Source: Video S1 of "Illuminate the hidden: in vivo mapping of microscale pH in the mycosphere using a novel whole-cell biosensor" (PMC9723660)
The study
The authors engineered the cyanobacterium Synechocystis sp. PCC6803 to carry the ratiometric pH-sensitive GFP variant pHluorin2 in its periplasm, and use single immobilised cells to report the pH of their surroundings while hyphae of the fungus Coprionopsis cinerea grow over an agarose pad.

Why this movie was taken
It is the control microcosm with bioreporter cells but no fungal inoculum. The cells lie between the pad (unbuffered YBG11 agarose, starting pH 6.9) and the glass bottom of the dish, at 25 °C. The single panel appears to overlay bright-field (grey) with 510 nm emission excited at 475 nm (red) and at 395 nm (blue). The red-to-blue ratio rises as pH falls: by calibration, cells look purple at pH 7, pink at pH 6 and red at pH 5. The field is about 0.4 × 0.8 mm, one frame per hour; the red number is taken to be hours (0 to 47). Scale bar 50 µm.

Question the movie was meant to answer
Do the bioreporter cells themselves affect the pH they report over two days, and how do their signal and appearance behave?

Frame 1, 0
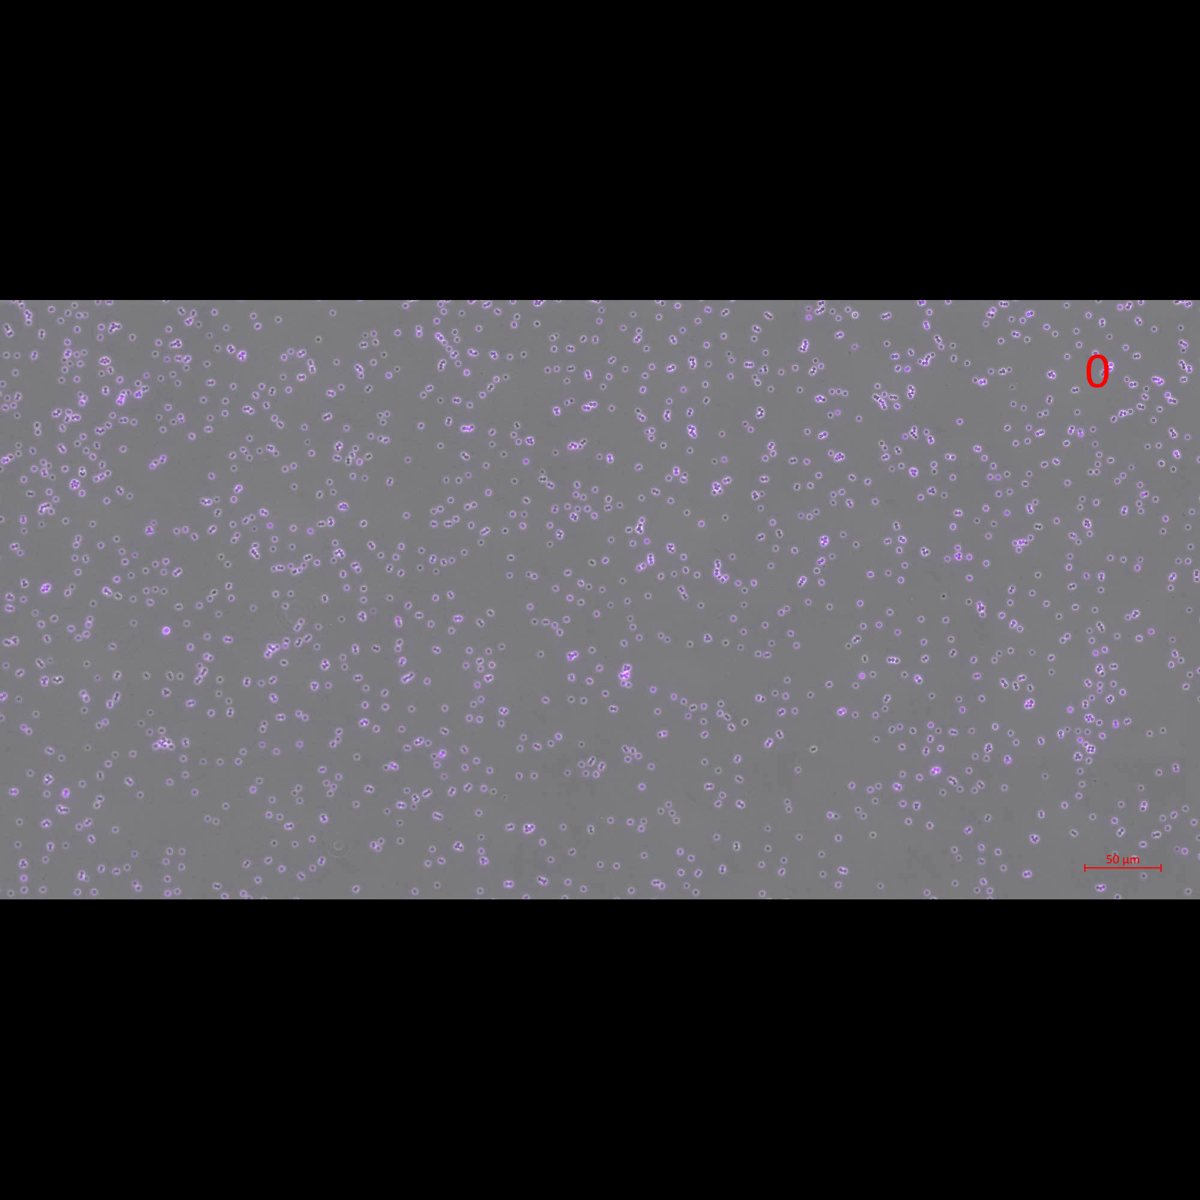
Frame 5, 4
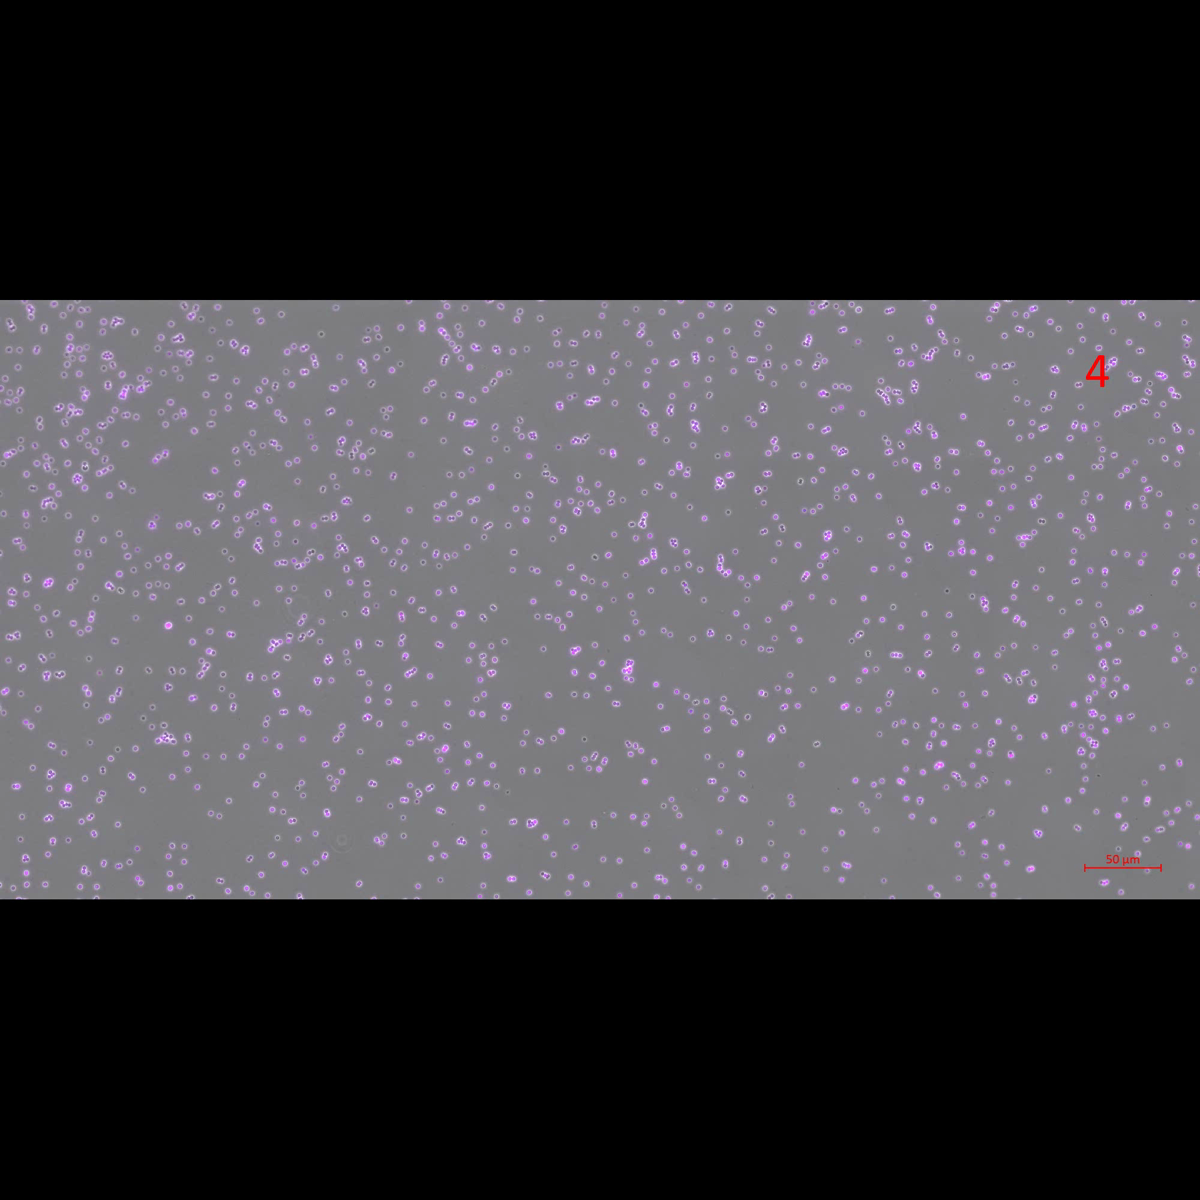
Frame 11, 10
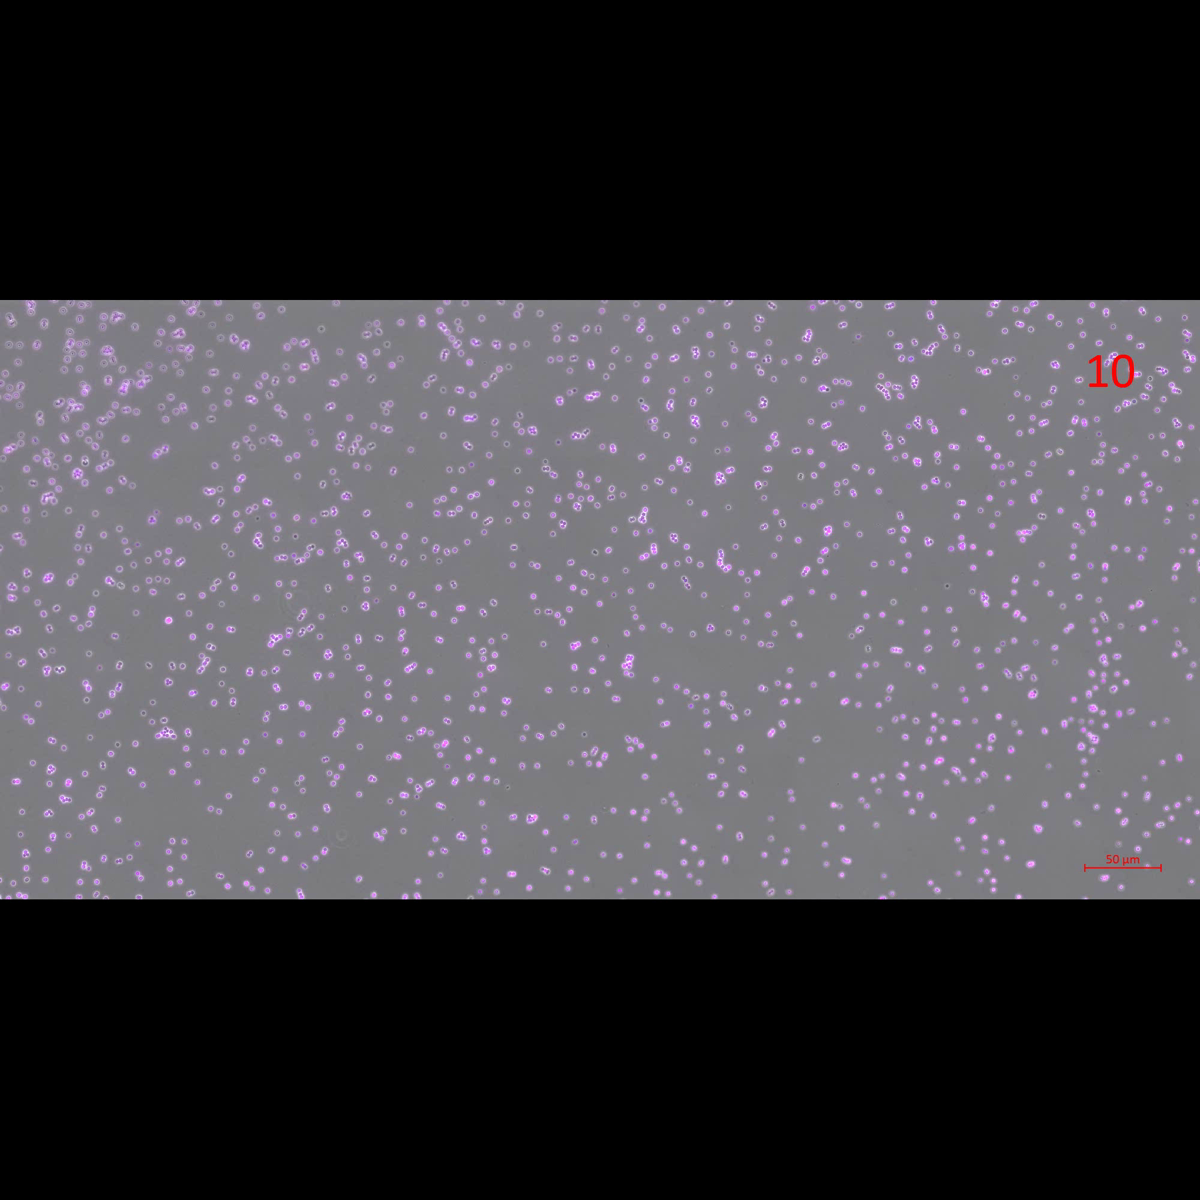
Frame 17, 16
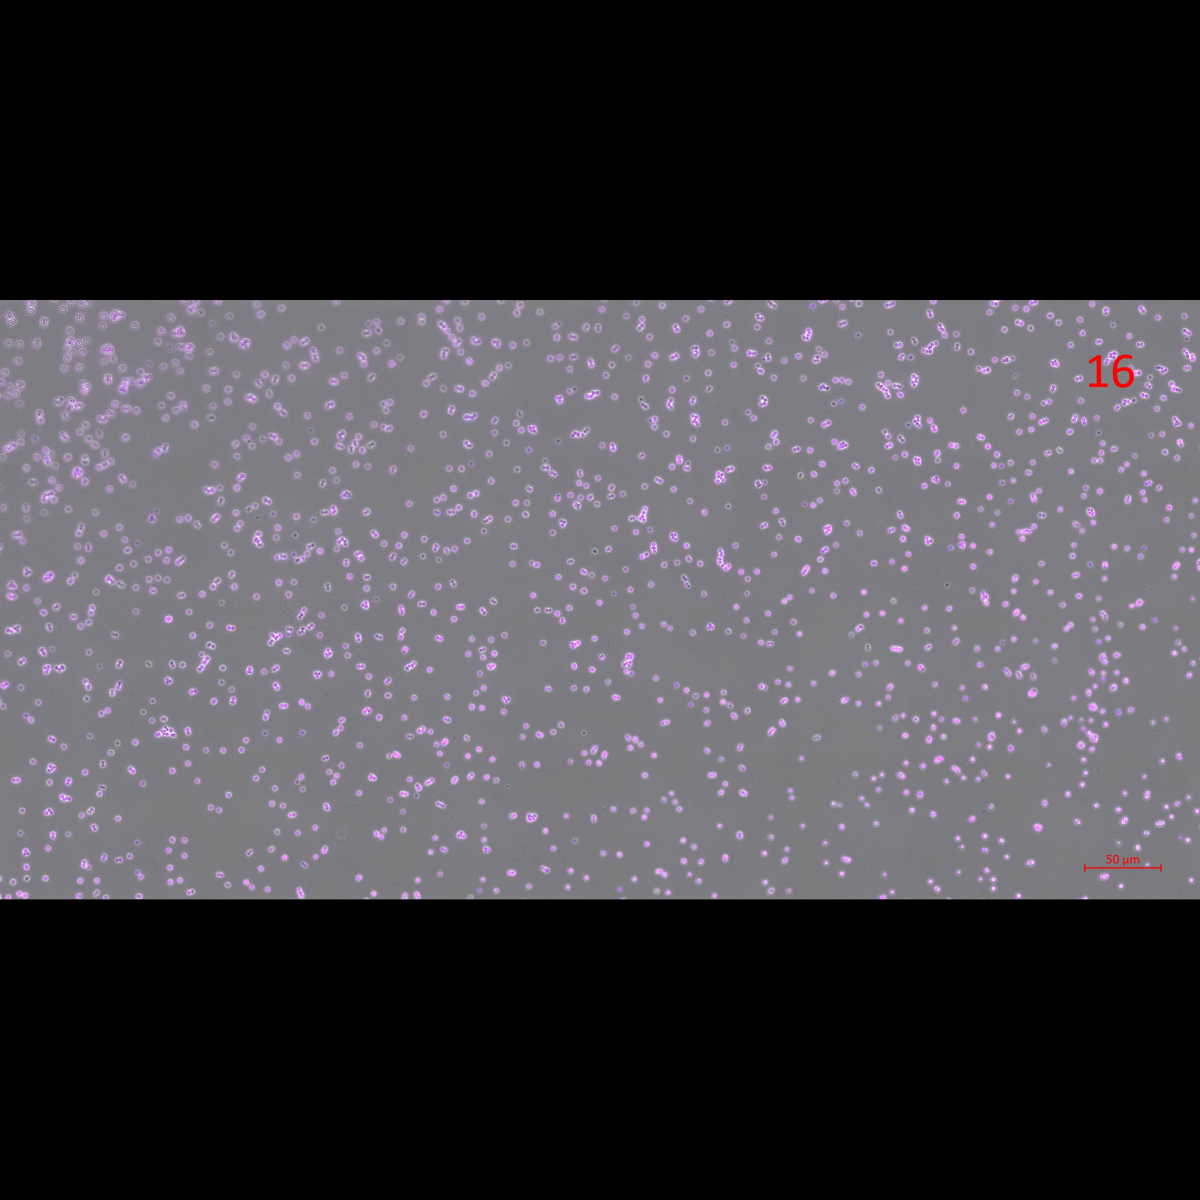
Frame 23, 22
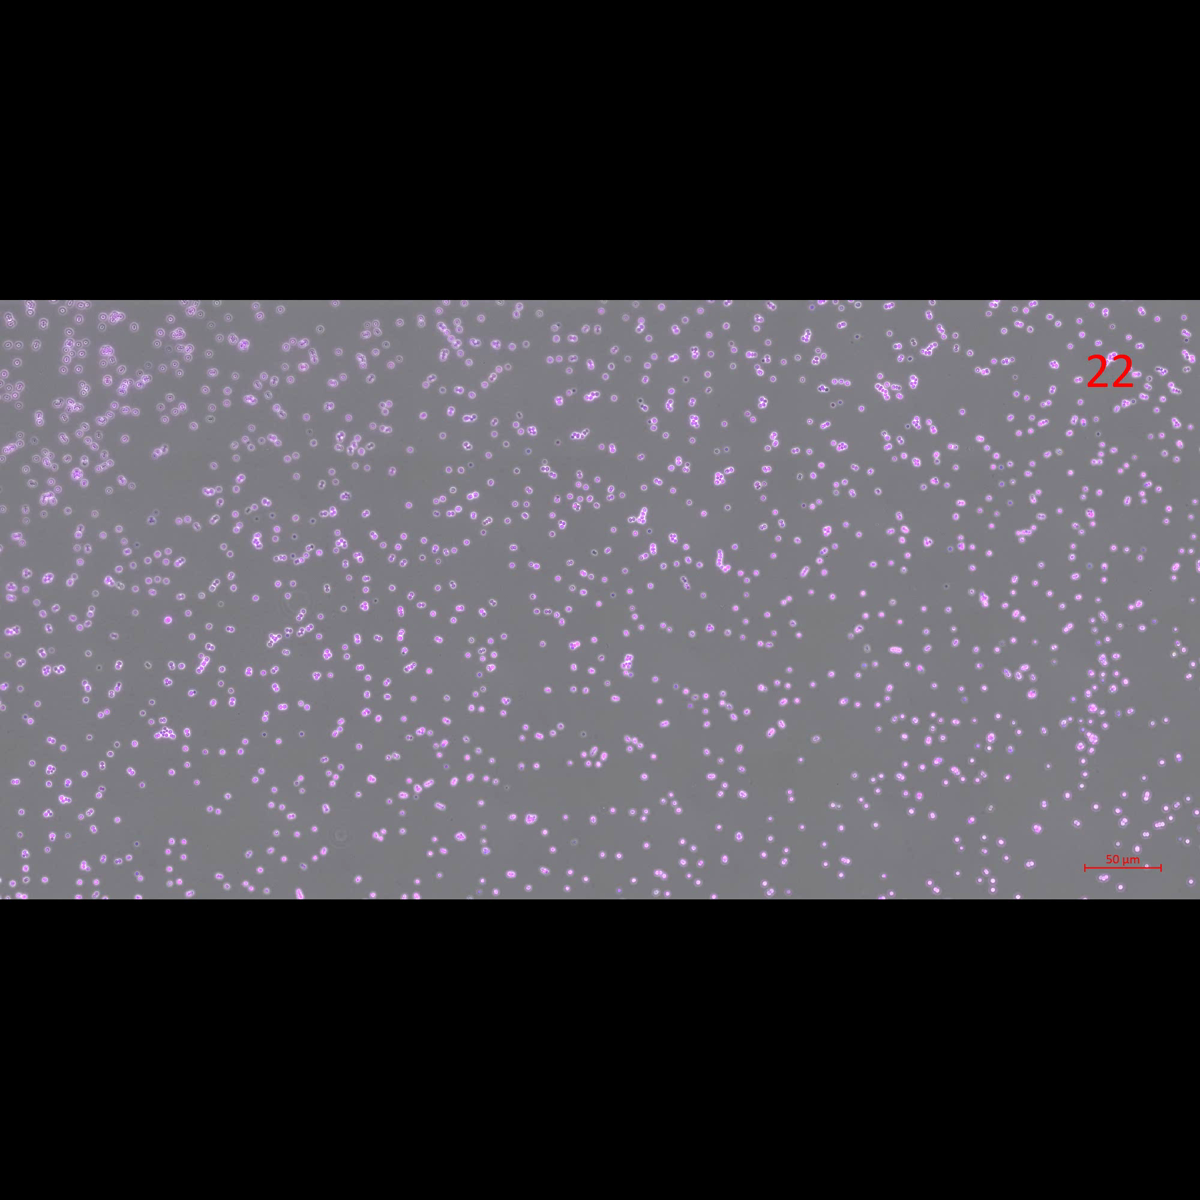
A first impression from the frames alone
Field-wide acid-like drift over about a day without any fungus. The 475/395 ratio rises by about 30% by hour 4 and about two-thirds by hour 28, then stays flat (my earlier measurements). Crowded and sparse areas move together. Small ions cross this field in minutes, so a time constant near eight hours needs a slower process. Candidates are CO2 exchange through pad and headspace, pooled respiration, cell adaptation to the pad, or a change in the reporter. After hour 4 the 475 nm signal rises while the 395 nm signal stays level. That also fits light-driven conversion of the chromophore, known for wild-type-like GFPs, partly offset by new reporter. Such conversion would mimic acid in this sensor. The fungal movie shares this early rise, so it bears directly on how that movie is read.

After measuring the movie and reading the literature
PH reporter drifts "acid" without any fungus
In the one no-fungus control movie, 615 of 658 measurable pH-reporting cells shift towards the colour that means acid within ten hours, by roughly two thirds to four fifths as much as in the fungal movie, although the paper plots its control as nearly flat; why they shift is untested.

The decisive tests of cause were not possible here, and there is only one fungus-free movie. What can be said is what that movie shows.

Cyanobacteria carrying a pH-sensing fluorescent protein were imaged hourly without fungus. Their 475/395 ratio rises from 0.54 to 0.70 in eight hours and 0.72 in ten; 615 of 658 measurable cells rise and 43 do not. Isolated and crowded cells move alike. The first reader saw a real drift but overstated its size (+39% by hour 28, not two thirds) and length: after hour 10 only 418 of 722 cells rise further, brightness-matched cells are flat, and the pooled tail is mixed with clipping and focus.

The early rise survives the obvious artefacts. Brightness-matched, unclipped cells show it (0.53 to 0.71), and within frames the ratio is unrelated to focus while it happens. A constant blue background cannot produce most of it, although the dimmest isolated cells start bluer, so it may add a little.

The cause is open. Light-driven conversion of the chromophore is disfavoured: cells at mosaic seams, which overlap should expose more, do not drift faster in the first four hours, and the 395 nm signal rises. Seam cells do end slightly higher, and the overlap is unstated, so it is not excluded. A later study with the same strain and exposures reports a stable fungus-free control in another chamber. Slow settling of weakly buffered agarose is my preferred inference, at about 45%; the plotted optode curve, level for four hours, speaks against it and for adaptation of cells or reporter.

The consequence lies in the paper's comparison. With its calibration the control movie drifts 0.30 pH units by hour 7 and the fungal movie 0.37; the paper plots about 0.09 and 0.4 and reads the early fungal fall as influence 1.8 mm ahead of the tips. Movie against movie, the control amounts to about 80% of the early ratio change pooled, or two thirds when brightness-matched. The matched share is lower at 1-2 hours, and clipping in the fungal movie may inflate the pooled share. The later fall towards pH 5 has no counterpart in the control.

Against this reading: my absolute pH misses Fig 4 by 0.13-0.14 in opposite directions in the two movies; these are compressed 8-bit overlays; Fig 4 may use another control pad; fixed separate thresholds flatten the drift but Otsu thresholds do not. Figures S4, S6 and S8 could not be viewed. Needed: a buffered fungus-free pad, unexposed fields, and a dye in a cell-free, fungus-free pad.

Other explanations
1. Cell or reporter adaptation without a change of pad pH (about 30%): cells moved from light and HEPES to dark agarose; altered periplasmic pH or share of reporter in the periplasm. For: optode in Fig 4 flat while cells drift; both signals brighten. Against: no movie test separates it from medium pH.
2. Light-driven chromophore conversion (about 12%). For: known for wild-type-like GFPs (established knowledge; I found no open test on pHluorin2); seam cells end slightly higher (columns, clock 8: 0.716 at seams vs 0.688 at centres; clock 20: 0.759 vs 0.716). Against: the early rise is no faster at seams (0-4 h 0.092 ± 0.012 vs 0.109 ± 0.006; rows 0.101 ± 0.012 vs 0.104 ± 0.007), where doubled dose would predict about 0.17-0.2; the 395 nm signal rises. Caveats: tile pitch is inferred from shading (rows also show a half-period pattern), overlap and lamp spill are not stated. This disfavours, not excludes.
3. Constant blue background diluted by brightening (about 3% as main cause). Needs frame-0 ratios of 0.32-0.64 from dim to bright cells; measured 0.48-0.55. Against me: among isolated cells the dimmest quarter was bluer (0.435 vs 0.546), so it may add a small part; the offset-free slope still rises 0.574 to 0.733 by clock 10.
4. Focus (about 3% for the early rise): within-frame Spearman -0.02 to -0.05 at clock 0-8; present later.
5. Display scaling or clipping (about 7%): clipping grows steadily, against per-frame autoscaling, and matched unclipped cells keep the rise. Raw channels unavailable; a background chroma step occurs near frames 7-9, after most of the rise.

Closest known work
Nearest: PMC9723660 (opened), the source: control called constant, early dip of about 0.09 plotted in Fig 4. Left as new: the larger drift in its own control movie and its size relative to the fungal movie.
PMC9224906 (opened, passages): same strain, exposures, hourly imaging; microfluidic fungus-free control reported stable at pH 7.2; differs in chamber, 40x objective, 7 h.
PMC5497024 (opened, passages): pHluorin2 in Candida; surface probe loses fluorescence below pH 6, calibration per condition advised; no near-neutral drift in the passages read.
PMC7302705 (abstract only): blue excitation of pHluorin can disturb bacteria.
PMC11910120 (abstract only): CO2 diffusion in hydrogels followed with pH dye; same kind of process, no bioreporter.

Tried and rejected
Rejected as main cause of the early rise: offset dilution, focus and clipping, local crowding. Disfavoured: light dose, via seams. Inconclusive: separate-threshold masking, optode colour decoding with approximate palette. Whole-field mean ratio unusable because of background chroma steps. The matched control/fungal share is unstable: 0.20 at 1 h, 0.45 at 2 h, 0.64 at 4 h, 0.67 at 7-8 h, 0.78 at 10 h; pooled shares are 0.74-0.85 but the fungal movie is more clipped (64% of cells at clock 0), which may inflate them. Not possible: second control movie, raw channels.

